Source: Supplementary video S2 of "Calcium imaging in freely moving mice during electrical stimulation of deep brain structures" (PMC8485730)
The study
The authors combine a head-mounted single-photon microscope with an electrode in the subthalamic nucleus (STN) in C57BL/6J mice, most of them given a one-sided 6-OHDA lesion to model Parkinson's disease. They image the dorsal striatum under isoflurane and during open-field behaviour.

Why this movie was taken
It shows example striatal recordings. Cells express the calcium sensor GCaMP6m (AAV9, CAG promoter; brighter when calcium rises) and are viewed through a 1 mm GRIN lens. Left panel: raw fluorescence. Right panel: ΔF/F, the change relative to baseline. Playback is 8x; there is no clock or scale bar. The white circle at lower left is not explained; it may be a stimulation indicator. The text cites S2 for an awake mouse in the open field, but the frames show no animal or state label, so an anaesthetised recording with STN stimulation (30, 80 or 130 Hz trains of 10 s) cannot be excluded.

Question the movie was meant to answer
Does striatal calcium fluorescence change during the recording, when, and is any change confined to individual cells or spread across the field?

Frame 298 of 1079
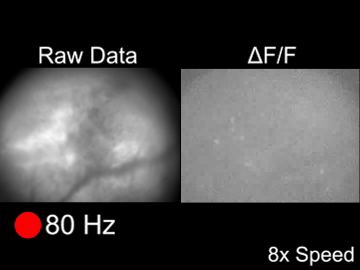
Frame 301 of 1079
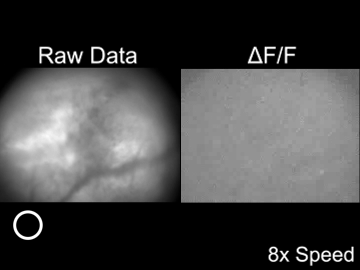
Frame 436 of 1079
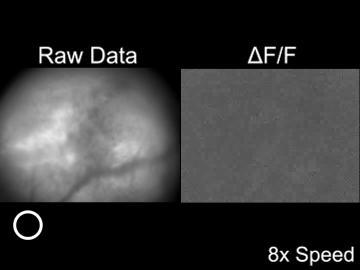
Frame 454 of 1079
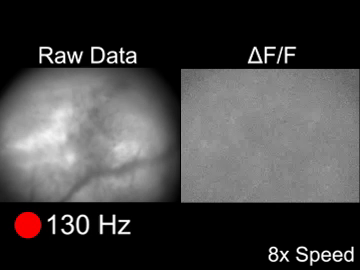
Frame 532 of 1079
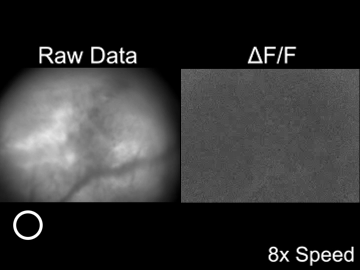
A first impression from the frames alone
Edge sites respond much more strongly to the second 80 Hz train than to the first. Seen: in the first 80 Hz train this region shows one clear compact spot, plus at most a very faint neighbouring point late in the train (298). In the first 130 Hz train several bright sites appear there (462), and they are strong again in the second 80 Hz train (820, 831). The nominal stimulus frequency was the same in both 80 Hz trains, and the cluster beside the dim central tissue returns in a similar layout. The faint point in 298 suggests the neighbouring site was weakly active rather than silent, which qualifies the notes. Inference: a subset of cells or processes may have been potentiated or brought nearer threshold by the intervening trains. A small focal or lateral shift at the lens edge could instead bring them into view.

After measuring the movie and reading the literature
Four edge spots brighter in second 80-Hz train
In one mouse, four of five spots at the edge of the striatal view responded more to the second of two 80 Hz stimulation trains while the fifth responded less; why is untested, and the paper already plots the clearest of these cells.

The test that would decide the cause, repeating 80 Hz without a 130 Hz train between, is not in this movie, and repetition in another movie could not be tested. What follows is one pair of 80 Hz trains in one mouse.

The movie shows striatal calcium signals during trains to the subthalamic nucleus in the order 30, 80, 130, 30, 80, 130 Hz. The first reader saw edge spots brighten more in the second 80 Hz train. That is real for four of five edge sites: -1.0 to 13.6, 8.4 to 21.3, 0.0 to 7.3 and 0.3 to 5.5 grey levels, against off-stimulus changes never above 1.8. The fifth, the compact spot of the first train, fell from 17.6 to 13.6. Among 15 other sites none rose by 5 or more, though two rose slightly (+2.6 and +1.4) and one fell by 3.6. The raw panel agrees.

A sideways shift does not explain it: the corner moved by at most 0.06 pixel, and shifting the first response image by up to 2 pixels does not create the gain. A small axial focus change was checked only by sharpness, which differed by 1.3%.

Cause cannot be told. A lasting general gain is not supported, because three of the five edge sites fell in the second 130 Hz train. But one did not change and one rose, and a gain specific to 80 Hz remains possible. I favour variable recruitment: 8 of 20 sites differed strongly between like trains, in both directions. Against it, 12 of 20 were repeatable, site patterns correlate between the two 80 Hz trains (0.72, or 0.82 in the raw panel), and all the 80 Hz changes sit in one corner. I tested whether the edge sites share a distinct time course. They do not: their mean correlation was 0.83, and 0.84 with left-side sites. Whether the sites are separate neurons is also untested.

The paper reports the core. Figure 6E shows the same field; its cell 4 misses the first 80 Hz train and responds to the second, and the text names it for heterogeneous responses to repeated stimulation. Figure S5 outlines corner cells but plots one 30/80/130 sequence. Figures 3, 4, 5 and 7 do not show it. What is left is the count of edge sites changing together, a small detail with weak statistics, since sites were chosen after viewing.

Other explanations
1. Potentiation or lowered threshold from intervening trains (about 15%). For: 4 of 5 edge sites rise in 80b; (171,321) rises in 130b (+3.4, z 6.4) and (181,313) does not fall (+0.7, z 0.8). Against: 3 of 5 edge sites fall in 130b (-7.0, -10.5, -7.0), 30 Hz responses stay at noise, and (171,321) falls in 80b. A lasting general gain is not supported; a gain specific to 80 Hz is not excluded. The no-130-Hz control cannot be run.
2. Slow drift in excitability, anaesthetic depth or electrode coupling (about 14%). For: could affect one local input, and fits the grouping. Against: 15 other sites average -0.37. No anaesthesia or current record; untestable here.
3. Focal or lateral shift (about 3%). For: the changes lie at the field edge and sharpness differs by 1.3%. Against: shift within 0.06 px, simulated shifts fail, the neighbour goes the other way. A small axial focus change was tested only through sharpness.
4. Display or compression (about 3%). Against: raw panel agrees and the edge-site maxima (182-223 with the site at 181,313 at 174) are below 255. For: coarse compression weakens the faintest sites.

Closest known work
Nearest: PMC8485730 (opened, source). Same recording; the response of edge cell 4 to repeats is plotted and named. Left as new: only the count, 4 of 5 edge sites up and 1 down against 0 of 15 others rising by 5 or more.
PMC10616374 (opened, keyword passages): cortical microstimulation with 10 s trains and two-photon imaging; reports high repeatability. Different region, direct stimulation.
PMC11002944 (opened, keyword passages): frequency-dependent activation and depression in visual cortex with repeated trains; the passages read do not follow single cells across repeats.
PMC8552016 (opened, keyword passages): electrode coatings; nothing matching in the passages read.
PMC7600337 and PMC9342952 (not opened, search abstracts only): striatal electrode recording and basal ganglia photometry during STN stimulation.

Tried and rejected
My first draft said neighbouring sites vary together; the control comparison (0.83 against 0.84) does not support a distinct shared time course, so that is withdrawn. It also said no other site rose; two rose slightly (+2.6 and +1.4). It said the gain did not carry over to 130 Hz; that holds for 3 of 5 edge sites. Early crops cut off the lower sites, corrected in a check after finding the panel runs to row 199. The one-window null of a check was discarded, as was its whole-panel saturation reading, which hit bright pixels outside the sites. Lateral shift and display causes were rejected. Five searches found nothing closer than the source.

